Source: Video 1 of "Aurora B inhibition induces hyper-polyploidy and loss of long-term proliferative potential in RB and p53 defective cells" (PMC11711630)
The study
The authors treat cultured human tumour cell lines lacking working RB and p53 with inhibitors of Aurora B, a kinase needed for chromosome segregation and cytokinesis, and follow how the cells divide and what becomes of their progeny, during treatment and after the drug is removed.

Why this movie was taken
It is the untreated control for companion movies of AZD2811-treated cells filmed after drug wash-out. C33A is a human cervical cancer line with RB and p53 function lost by mutation. No inhibitor was given. Cells grow in a culture dish and are filmed live in a single greyscale, transmitted-light field (phase contrast by appearance), with no fluorescent marker. The movie legend gives one image every 30 min for 4 days (the general methods say every 20 min; 188 frames fit 30 min). No clock is printed. Scale bar 50 µm.

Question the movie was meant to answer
Without drug, how do individual C33A cells behave over four days, what is the outcome when they enter mitosis, and how does the population in the field change?

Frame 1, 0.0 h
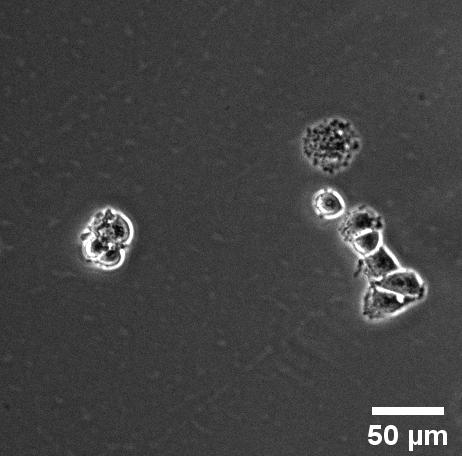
These are C33A cervical carcinoma cells, epithelial-type cells that grow attached to the dish and to one another. Without functional RB, E2F-driven entry into S phase is poorly restrained; without p53, the usual p21-dependent arrest after a faulty mitosis is missing. Their progeny therefore depend heavily on mitosis itself working. Aurora B, within the chromosomal passenger complex, destabilises wrong kinetochore–microtubule attachments, supports the spindle checkpoint and helps control cytokinesis and abscission. Here it is uninhibited, so the movie tests how often an entering cell rounds up, splits in two and yields daughters that survive and divide again.

The population starts sparse, with ample room to grow. On one side, about five cells adhere in a chain, most of them flattened and angular with dark interiors, as expected of interphase; bright seams mark their contacts. A separate compact cluster holds perhaps three or four thicker, partly rounded cells, possibly a small clone or cells still spreading. Near the chain's end, a rounded cell under 20 µm across could be mitotic, newly divided or weakly attached; no chromosome plate is clear. The coarsely granular, halo-poor disc beyond it, nearly 40 µm across, is flattened onto the dish: it could be a spread, vesicle-rich cell or a dying one. One frame cannot settle either fate.

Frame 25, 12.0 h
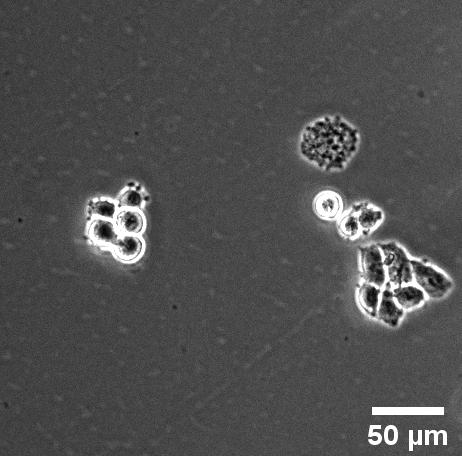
With Aurora B uninhibited, C33A cells complete bipolar divisions: three of the five chain cells each yield two daughters. The first is a sphere by 2 h, its dark centre probably condensed chromosomes, and is two cells by 3 h. Its daughters re-spread unevenly, one flattening at once while its sister stays round until about 7 h. The granular cell at the chain's end, which had gradually rounded, is a sphere at 8.5 h and a pair by 9 h; a neighbour, fully round from 8.5 h, is two cells by 10 h. Each mitosis thus takes about 0.5–1.5 h. Mitotic rounding reflects loosened adhesions and cortical tension; re-spreading marks the return to interphase. The main patch now holds six joined cells, with the third pair just outside.

The other cluster loosens abruptly between 11 and 11.5 h. One of its four visible cells gives way to two small round bodies, probably daughters, making five.

The isolated round cell never divides or spreads in 12 h, so ordinary mitosis is unlikely; it is probably poorly attached, arrested or dying. The granular disc persists without breaking up, so its viability remains unclear.

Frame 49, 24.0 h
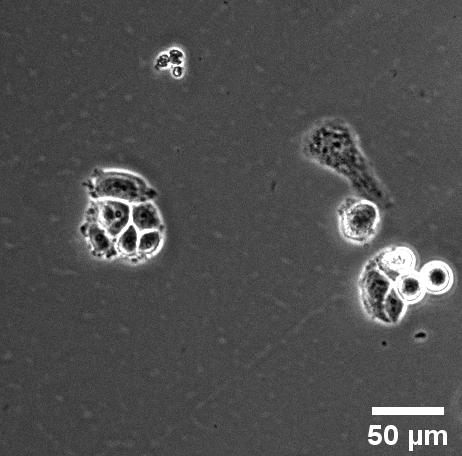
The C33A progeny divide again early in the interval, and one mitosis is clearly slow. In the separate cluster, a cell rounds fully at 13 h, is dumbbell-shaped in cytokinesis at 13.5 h and is two cells by 14 h. One daughter re-spreads at once; the other stays round until 16.5 h and flattens at 17 h. The cluster then spreads into an epithelial island of six or seven cells joined along bright seams. By 18 h no seam separates the late daughter from the cell beside it, so overlap, or fusion after incomplete cytokinesis, is possible.

In the main patch, a cell is a sphere with a dark centre from 13 to 17.5 h, far longer than the 1 h or so seen earlier. It then gives way to two or three bright bodies by 18.5–19 h, one of which stays refractile while flat cytoplasm spreads beside it. This suggests a checkpoint-prolonged mitosis, even without drug, with at least one poorly recovering daughter. By 24 h two patch cells are round with dark centres; the outer one, still angular at 22.5 h, has rounded quickly, as expected for mitotic entry.

The granular disc is alive: from 21 h it sends a long process toward its neighbours and polarises, which needs working actin and adhesion. The isolated round cell is gone by 16 h, probably detached. The nearby sister pair compacts within one rounded outline; stacking, engulfment and fusion all remain possible.

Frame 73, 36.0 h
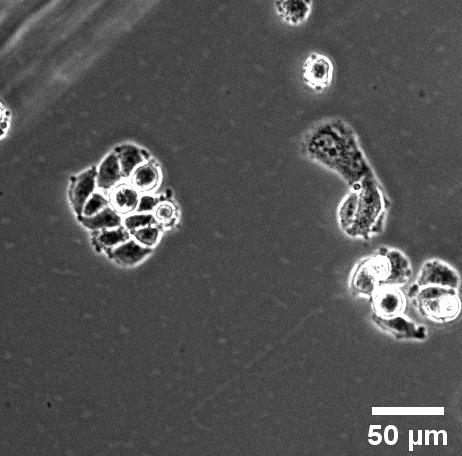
The separate C33A island roughly doubles, from six or seven cells to about thirteen, as its cells enter mitosis in close succession. Its top cell rounds at 28 h and is two cells by 29 h. An edge cell, round at 30–30.5 h, is a pair by 31 h; in that same half hour two flat columnar neighbours give way to small round bodies, settling as about four cells by 31.5 h. Another cell rounds at 32 h and is two by 32.5 h. A large central cell is a sphere at 35.5 h, and at 36 h two rounded cells lie there, possibly its daughters. These rapid resolutions fit timely chromosome alignment and cytokinesis with Aurora B active. Daughters wedge back among neighbours. A small bright, knobbly cell at the edge may be a slow-spreading daughter or dying.

In the main patch, the outer rounded cell is two by 24.5 h. The inner one, still a sphere at 25.5 h, gives way to two smaller bodies at 26 h, so it probably divided too; the progeny pull away as a separate group. A larger patch cell rounds by 33.5 h and is replaced at 35 h by a flat elongated cell and a bright body, probably its daughters, while a neighbour becomes a sphere with a dark centre at 35.5–36 h.

The compacted sister pair shows two bodies again by 35.5 h, favouring stacking or cell-in-cell release over fusion, though late division remains possible. The granular cell stays polarised and undivided. Rounded cells appearing nearby at 34–36 h probably drifted in, so they are not local progeny.

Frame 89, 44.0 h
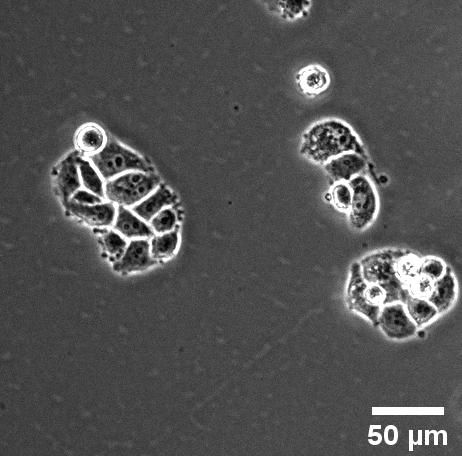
C33A cells mostly return to interphase over this interval, with two divisions. In the main patch, the sphere seen at 36 h is drawn out into an hourglass at 36.5 h and is two bodies by 37 h. One probably flattens into the patch; the other shrinks to a small refractile body and stays so through 44 h, suggesting one daughter that recovers poorly. In the former sister pair, one cell rounds around a dark centre at 37–37.5 h and is two cells by 38–38.5 h, while its sister stays flat. This further favours stacking over fusion. One daughter flattens by 40 h; the other spreads by 42 h, then partly rounds again at 44 h, too soon for a likely second mitosis. The granular neighbour remains undivided.

The separate island still holds about thirteen cells. Its two rounded cells flatten by 36.5–37 h, as expected of daughters, though a gain in number is not clear. The small bright edge cell spreads by 37 h, favouring a slow daughter over a dying one. Most cells now show nucleoli, but one, flat at 43.5 h, is a sphere at 44 h, probably entering mitosis.

The main patch and its separated group rejoin into one island. Other persistent refractile cells there may be dying or poorly attached.

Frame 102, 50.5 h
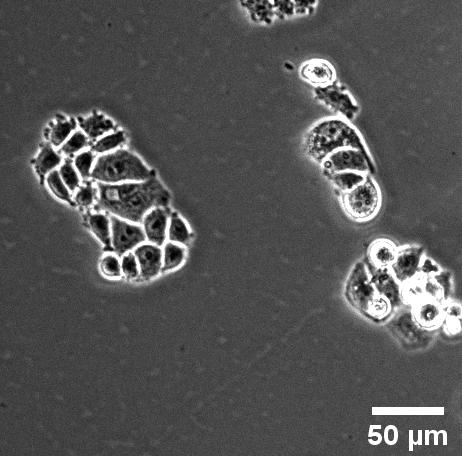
C33A cells in the separate island go through a burst of mitoses, and the island grows from 13 to about 19 cells. The cell that rounded at 44 h is two blebbing daughters by 44.5–45 h. Between 47 and 48.5 h, three flat cells on one flank give way to about six compact cells, while one at the opposite edge becomes a touching pair at 48.5 h; another rounds at 49.5 h and is two cells by 50 h. Such quick resolution suggests prompt spindle-checkpoint release and cytokinesis. The clustering probably reflects shared ancestry and similar cycle lengths. One interior cell rounds at 48.5 h, but no daughters can be distinguished. Most progeny have re-spread and sealed against neighbours.

In the chain, the granular cell still has not divided; the large end cell rounds, but without a clear chromosome mass. Above it, the isolated round cell becomes one round and one spreading cell by 46 h, either by division or separation of stacked cells.

The main patch again contains several rounded cells. Two become spheres with dark centres at 49.5 h and a third at 50 h, probably mitotic, but crowding hides outcomes.

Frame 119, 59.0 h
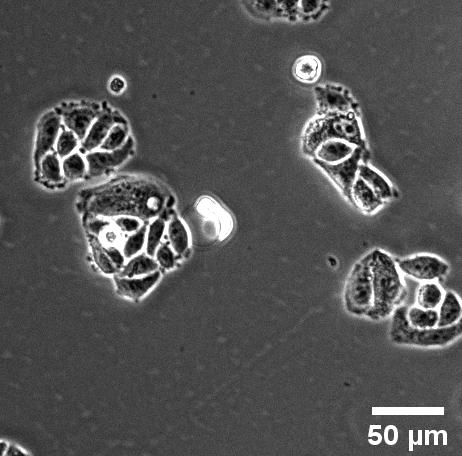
C33A cells now both divide and migrate, and their movement pulls the separate island into two epithelial groups between 52 and 55 h. The break opens as the large cell beside the vacuole-bearing one abruptly rounds: flat at 51 h, it is a sphere with a dark, clumped centre at 51.5 h. The vacuole-bearing cell then contracts or is overlapped, and about three bright bodies lie over it at 52.5 h. By 54–55 h it spreads into the gap, larger and flatter. The sphere probably divided, but overlap hides how many products it left or whether any joined the vacuole-bearing cell. Both groups stay tightly sealed.

In the lower group, a central cell rounds at 54.5 h, is two compact cells by 55 h and flattens by 56 h. A basal cell rounds by 53 h; a refractile body persists beside a flat cell until 56.5 h, then spreads at the tip by 57.5 h, probably a slow-recovering daughter. One rounded cell left near the break persists through 59 h, suggesting delay or death. The islands together hold roughly 21 cells.

The chain's end cell, rounded at 50.5 h, divides slowly: it elongates at 54 h, two bodies appear at 55 h and both spread by 56 h. The granular cell remains undivided, as does the isolated round cell, which deforms at 53.5 h then rounds again.

In the main patch, one sphere with a dark centre lasts from 51.5 to 53.5 h, becomes two bodies at 54 h and re-spreads by 54.5 h. Another, round at 55.5–56 h, is two cells by 56.5 h and flat by 57.5 h. Other rounded cells disappear, exposing about seven mostly flat cells.

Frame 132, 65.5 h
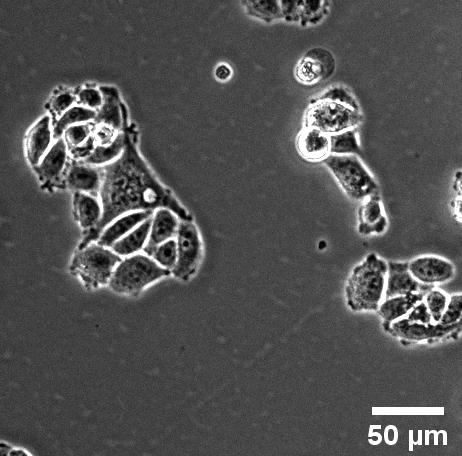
C33A cells continue to divide while their islands remodel. In the main patch, one large flat cell starts rounding at 61 h, is a sphere with a dark centre at 62–63.5 h, becomes two bodies at 64 h and has re-spread among its neighbours by 65 h: a two-way division with about 2 h spent round, as expected with Aurora B active.

The two epithelial groups rejoin by 61 h. The vacuole-bearing cell then elongates between them, probably under traction from both sides. In the upper group, a marginal cell rounds at 62.5 h and gives way to two compact cells by 63.5 h, probably daughters, while a refractile, vesicle-studded body among its neighbours may be a dying cell. The lower group's persistently round cell is lost from view by 62 h; two cells then appear along the bridge, but their parentage is unclear.

The isolated round cell develops a smooth, pale-textured bulge by 60 h that persists, probably membrane ballooning during lytic death rather than spreading.

The chain rearranges and stretches into single file. A middle cell rounds at 60–61.5 h, but no added cell can be counted when the chain resettles at 62–63 h, so its outcome is open. Another rounds between 65 and 65.5 h, probably entering mitosis; the granular cell becomes more compact but remains undivided.

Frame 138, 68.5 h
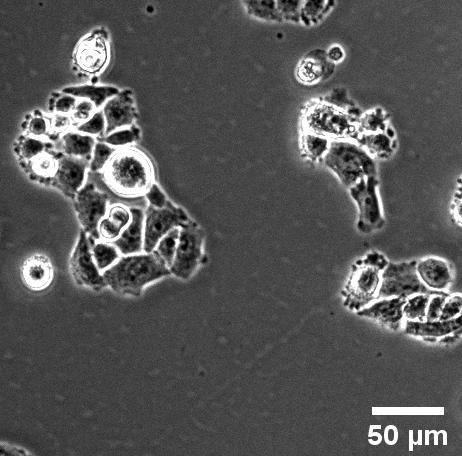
The giant vacuole-bearing C33A cell at last pulls in its flat body, within 30 min. At 68 h it still bridges the two epithelial groups; at 68.5 h a sphere about 28 µm across, with a dark, clumped centre, occupies its place. This is probably mitotic entry with condensed chromosomes. Ordinary mitotic spheres here measure 17–22 µm, so the giant has roughly three times their volume and is probably polyploid; even untreated cultures may thus contain earlier failed divisions. Its outcome is not yet visible.

Beside it, a lower-group cell is caught in late mitosis at 68.5 h: a cleavage furrow pinches it in two, with a dark bar in each half, probably the separated chromosome masses. This is ordinary bipolar division next to the giant.

The upper group divides actively. A marginal cell is two round daughters by 66 h, which bleb and re-spread by 67 h. Near the centre, about five compact bodies appear at 66.5 h and flatten by 68 h, so at least one division is likely, though crowding hides parentage. A neighbour rounded at 66.5 h leaves a persistent refractile body, perhaps a dying daughter.

In the chain, the rounded cell disappears as two compact cells appear opposite by 66.5 h, probably its displaced daughters; the granular cell stays undivided. Isolated round cells arriving beside the island probably drifted in.

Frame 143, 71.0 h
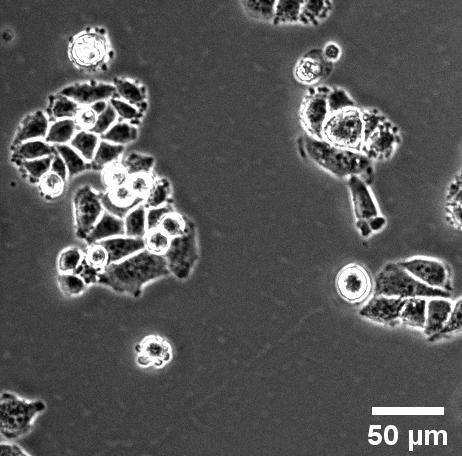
The giant C33A cell divides abnormally. After at least 1 h as a sphere with clumped, probably condensed chromosomes, it elongates into several lobes by 70 h and blebs at 70.5 h, leaving bare dish on one side. By 71 h at least three round bodies sit over its place, while grainy, flattened cytoplasm starts to spread at the cluster's margin. This fits multipolar or incomplete cytokinesis in a polyploid cell, although neither spindle nor DNA is labelled and overlapping neighbours could inflate the count. In other tetraploid cells, losing p53 raises the frequency of multipolar mitosis (PMC3208627), and such progeny are often aneuploid; survival here is still open.

Around it, ordinary bipolar mitosis continues. In the upper group, a marginal cell shows a dark bar, probably the metaphase plate, at 69 h, is two cells by 69.5 h and has largely re-spread by 70 h. In the lower group, one cell divides by 70.5 h and another by 71 h. The cell cleaving at 68.5 h yields two daughters that separate by 69 h and settle among neighbours.

The main patch's edge cell has stayed round since 69 h, probably in mitosis and undivided. The chain shows no clear division.

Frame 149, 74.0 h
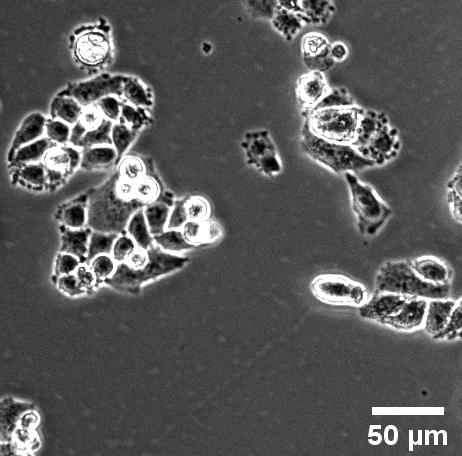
The giant C33A cell's mitosis now appears to leave one large adherent product as well as small loose ones. A broad, pale cell spreads out from beneath the three round bodies on both sides, reaching by 71.5–72 h dish that was bare at 70–70.5 h. It therefore probably is the giant's own main product, re-adhering after cytokinesis that cut off only part of its volume, though a neighbour hidden underneath is not excluded. The three bodies, about 11–15 µm across, stay rounded through 74 h, whereas ordinary daughters here usually re-spread within about an hour, so chromosome content and viability remain unknown.

Bipolar mitosis continues alongside. In the lower group, a marginal cell contracts at 71.5 h, is a sphere with a dark centre at 72 h, gives two cells by 72.5 h and has re-spread by 73.5 h. Another, round at 73.5 h, probably becomes two by 74 h. A third, rounded at 73.5 h, then shows a pale bulge, either division or blebbing. In the upper group, a cell round at 71.5–72 h has flattened by 73 h, probably after dividing.

The main patch's edge cell stays round until 72 h, then elongates with a small end lobe: delayed, unequal cytokinesis or exit without division. The loose knobbly cell disappears; another granular cell appears between islands and starts spreading.

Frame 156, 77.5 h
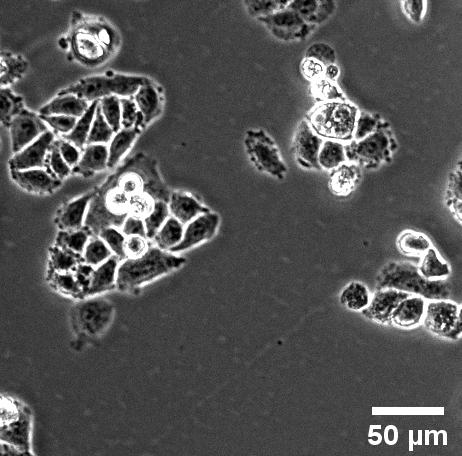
C33A cells keep dividing, but many rounded ones are lost at once. Between 76.5 and 77 h, the upper group's two persistent refractile bodies, a bright body on the lower group and round cells beside the chain all disappear. This probably reflects medium movement shaking off weakly adherent cells, whether dead or mitotic, so disappearance alone cannot be counted as death. The flat sheets beneath stay sealed.

At the chain's base, a flat cell is a sphere at 75 h, a round pair at 75.5 h and two spread neighbours by 76.5 h, a timely division. The main patch's upper cell rounds by 76.5 h and is two bodies at 77.5 h. A spindle-shaped cell below the chain rounds by 76 h with a dark centre but is lost before any daughters appear.

The giant's three round bodies remain round 6.5 h after its division, making normal recovery less likely, while the pale cell stays spread beneath them. The main patch's delayed edge cell has no separate end lobe by 74.5 h, stays drawn out as a spindle until 76.5 h, then compacts into one small granular body by 77.5 h. This favours mitotic exit without division, or death, over unequal cytokinesis. Cells entering beside the upper group join it, so growth there now includes migration.

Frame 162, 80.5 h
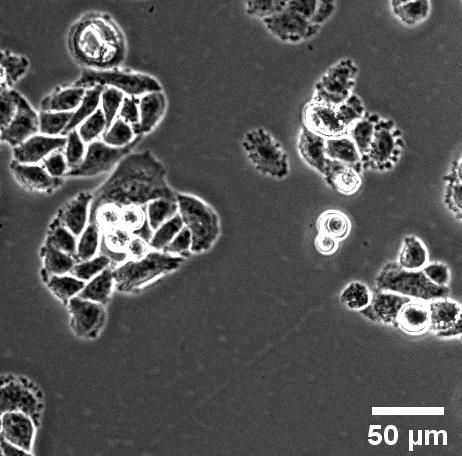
C33A cells mostly re-spread and tighten their islands now, with one completed division and one new mitotic entry. The main patch's upper pair proves to be daughters: both are rounded teardrops at 78 h and flat by 78.5 h. Below them, a cell becomes a sphere with a dark centre by 79 h and remains undivided at 80.5 h, probably in mitosis.

The giant's three round bodies shift across the pale cell and gather beside another persistently round cell. They are therefore loosely attached, and still have not spread about 9.5 h after division, whereas the pale cell, probably the giant's main product, stays adherent. The lone cell below joins the lower group, again adding cells by migration.

At the chain's top, a spread cell replaces the pale bulge and rounded bodies by 78.5 h, perhaps recovery or exposure of an underlying cell. The large rounded cell above the upper group extends and retracts protrusions around a bright interior, so it is probably alive; a vacuole or engulfed cell is possible. The round pair appearing below the chain at 80.5 h probably drifted in.

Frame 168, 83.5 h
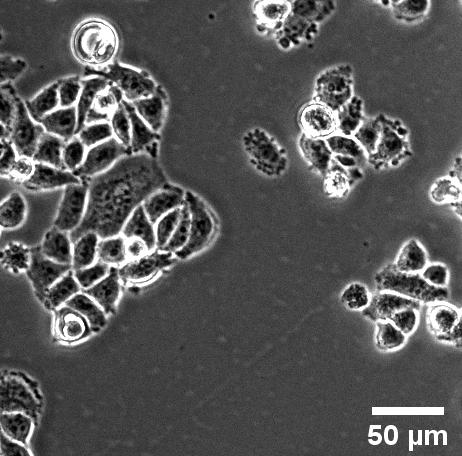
C33A cells keep dividing while the adherent sheet closes its gap. The main patch's sphere completes mitosis after about 2 h: it is two round cells by 81 h, and both re-spread by 82.5–83 h. In the upper group, a central sphere at 81.5 h probably becomes two compact cells by 82 h, and a marginal pair, round at 82.5 h, has flattened by 83 h. A third rounded cell there gives way to unequal, refractile bodies, so blebbing daughters or death remain possible.

The giant's three round bodies leave the pale cell between 81.5 and 82 h without ever spreading. A round body appearing on the upper group at 82 h may be one of them, displaced. The uncovered pale cell is very large, with many nucleolus-like spots, suggesting polyploidy or several nuclei, as expected if the giant's mitosis ended with incomplete cytokinesis; its spreading helps rejoin the two groups by 82.5 h.

A round cell reaches the lower group's tip at 81 h and by 81.5 h appears ringed by a spread margin. Engulfment, overlap, or simply its own lamella around a domed body are all possible.

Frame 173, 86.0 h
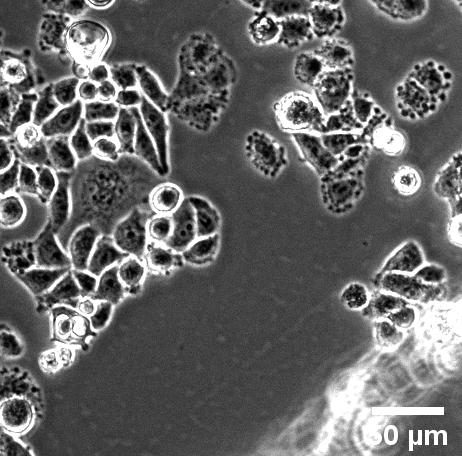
C33A cells go through another burst of mitoses, most resolving into two cells within about an hour. In the lower group, a sphere with a dark bar at 84.5 h, probably the metaphase plate, is two cells by 85 h; a tip cell, round at 84.5 h, is a pair by 85 h and flat by 85.5 h. In the upper group, a cell beside the large pale cell is a sphere at 85 h and two cells by 85.5 h. An elongated neighbour, still flat at 85 h, is a touching pair at 85.5 h and re-spread by 86 h, unusually fast. The pale cell itself stays flat and undivided, while a fresh sphere at its edge is probably entering mitosis.

At the chain's top, a round pair seen at 84–84.5 h spreads by 85.5 h, probably daughters.

The lower tip cell now encloses two rounded bodies, favouring engulfment or vacuoles over simple overlap. The large round cell above balloons, suggesting swelling or a growing vacuole. Granular cells entering nearby add immigration to growth; out-of-focus material partly obscures the main patch.

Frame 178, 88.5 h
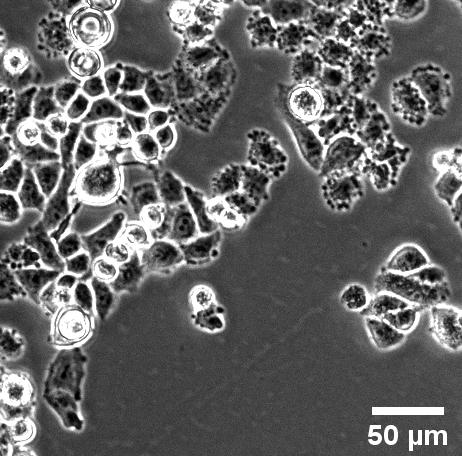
The giant pale C33A cell, flat at 88 h except for a lifting lower margin, abruptly pulls in by 88.5 h. It becomes a sphere about 28 µm across with a dark clumped centre, tethered to neighbours by long, probably retraction, fibres and leaving a hole in the sheet. It matches the first giant in size, 20 h after that cell rounded, so if it is that giant's product it has probably cycled again. This is probably mitotic entry by a polyploid or multinucleate cell, which missing p53 would permit; contraction or detachment under stress remains possible.

Smaller cells still divide quickly around it. The sphere at its edge is two cells by 86.5 h, and both are spreading by 87.5 h. A lower-group cell rounds by 87 h, is two at 87.5 h and compact neighbours by 88 h; an upper elongated cell becomes a round pair between 87.5 and 88 h. Another sphere at 88 h gives way to a row of three small bodies, perhaps abnormal division or overlap.

The lower tip cell now surrounds one large rounded body, strengthening engulfment without excluding a vacuole. Just below it, refractile bodies give way by 86.5 h to spreading granular cells, so such bodies are not necessarily dead. Granular cells also join from outside, inflating local growth.

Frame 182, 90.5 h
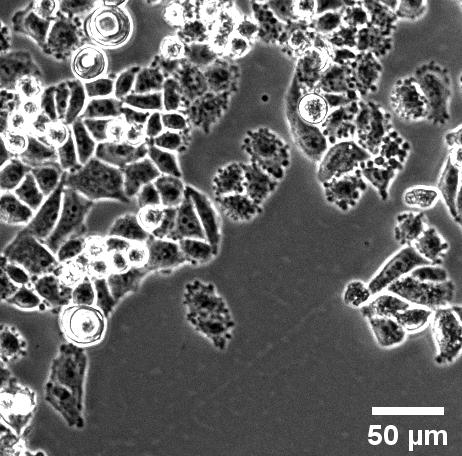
The giant C33A cell divides and its products survive the first step, favouring mitosis over detachment. The sphere gives way to a cluster of unequal, blebbing bodies at 89 h, one spreading back along a retraction fibre. By 89.5 h a large speckled cell and a darker one beside it cover dish that was bare at 88.5 h, and an elongated cell to the lower left may also be a product. They are sealed against neighbours at 90.5 h, but a smooth cell-free gap roughly 30 by 15 µm remains below them. This was probably an unequal or multipolar division; ploidy is unmeasured, and because rounding to re-spreading took only about an hour, contraction followed by re-spreading is not excluded. As after the first giant's mitosis, a large flat product re-adheres quickly, so abnormal mitosis need not be immediately lethal here, and missing p53 may permit further cycling.

The lower tip cell withdraws its spread margin and rounds around its inner body, consistent with a cell-in-cell structure or a vacuole. Below the sheet, a refractile and granular pair spreads by 89 h, showing that both were viable. Clusters of round cells appear abruptly by 89.5 h, probably carried in, as do the granular cells joining the opposite island.

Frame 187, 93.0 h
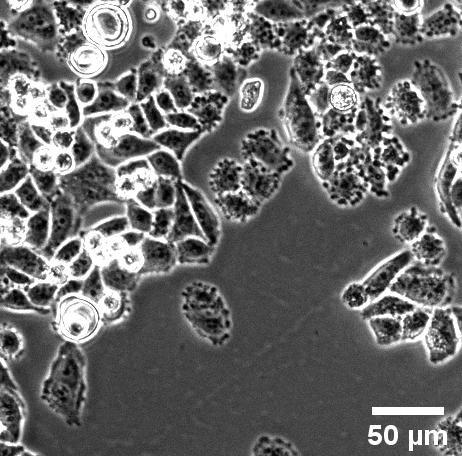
C33A cells end the film still adherent and cycling, though this interval is mostly interphase. At the sheet's lower margin, one cell is a sphere with a dark centre at 91 h; a round cell beside the cell-in-cell structure at 92 h spreads by 93 h, perhaps its daughter. In the opposite island, a sphere at 92.5 h gives way to flatter cells by 93 h, a possible division. An upper-group cell has just rounded.

The giant's large speckled product stays flat and joined to neighbours about 4 h after division, so it survives, though further cycling is unproven. The smooth gap below it narrows but persists, so the sheet has not yet sealed over the space the giant left.

Refractile bodies ride on the sheet without spreading, while others appear and vanish within one frame, probably drifting. Over four days, untreated cells usually divided promptly in two, with a few slow or abnormal mitoses and some loss; immigration means local crowding overstates proliferation.

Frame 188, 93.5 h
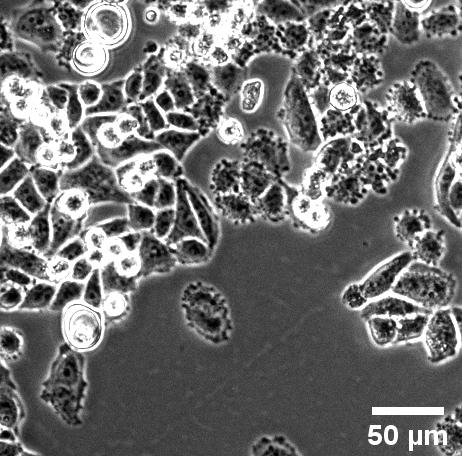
C33A cells stay adherent and sealed in this final half hour, with a few starting to round but no division that can be confirmed. A cell in the opposite island and another at the lower group's outer edge become rounder with brighter borders, perhaps early mitotic entry, though the film ends before any outcome. The round cell beside the cell-in-cell structure brightens into a compact sphere again, so its spreading at 93 h was not a stable return to interphase, weakening the idea that it was a recovering daughter.

The biggest change is probably arrival. A smooth, dark cell now fits against the granular foursome, with refractile bodies crowded beside it where the dish was bare, and another sphere sits nearby. No local cell visibly supplied these bodies, so drift or migration is likelier than division, again making crowding a poor measure of proliferation. A sphere with a dark, clumped centre also appears at the edge of the giant's speckled product; the flat cells beneath it are all still in place, so it probably settled there, although mitotic rounding of a neighbour is possible. The speckled product remains flat and undivided, with the gap below it still open.

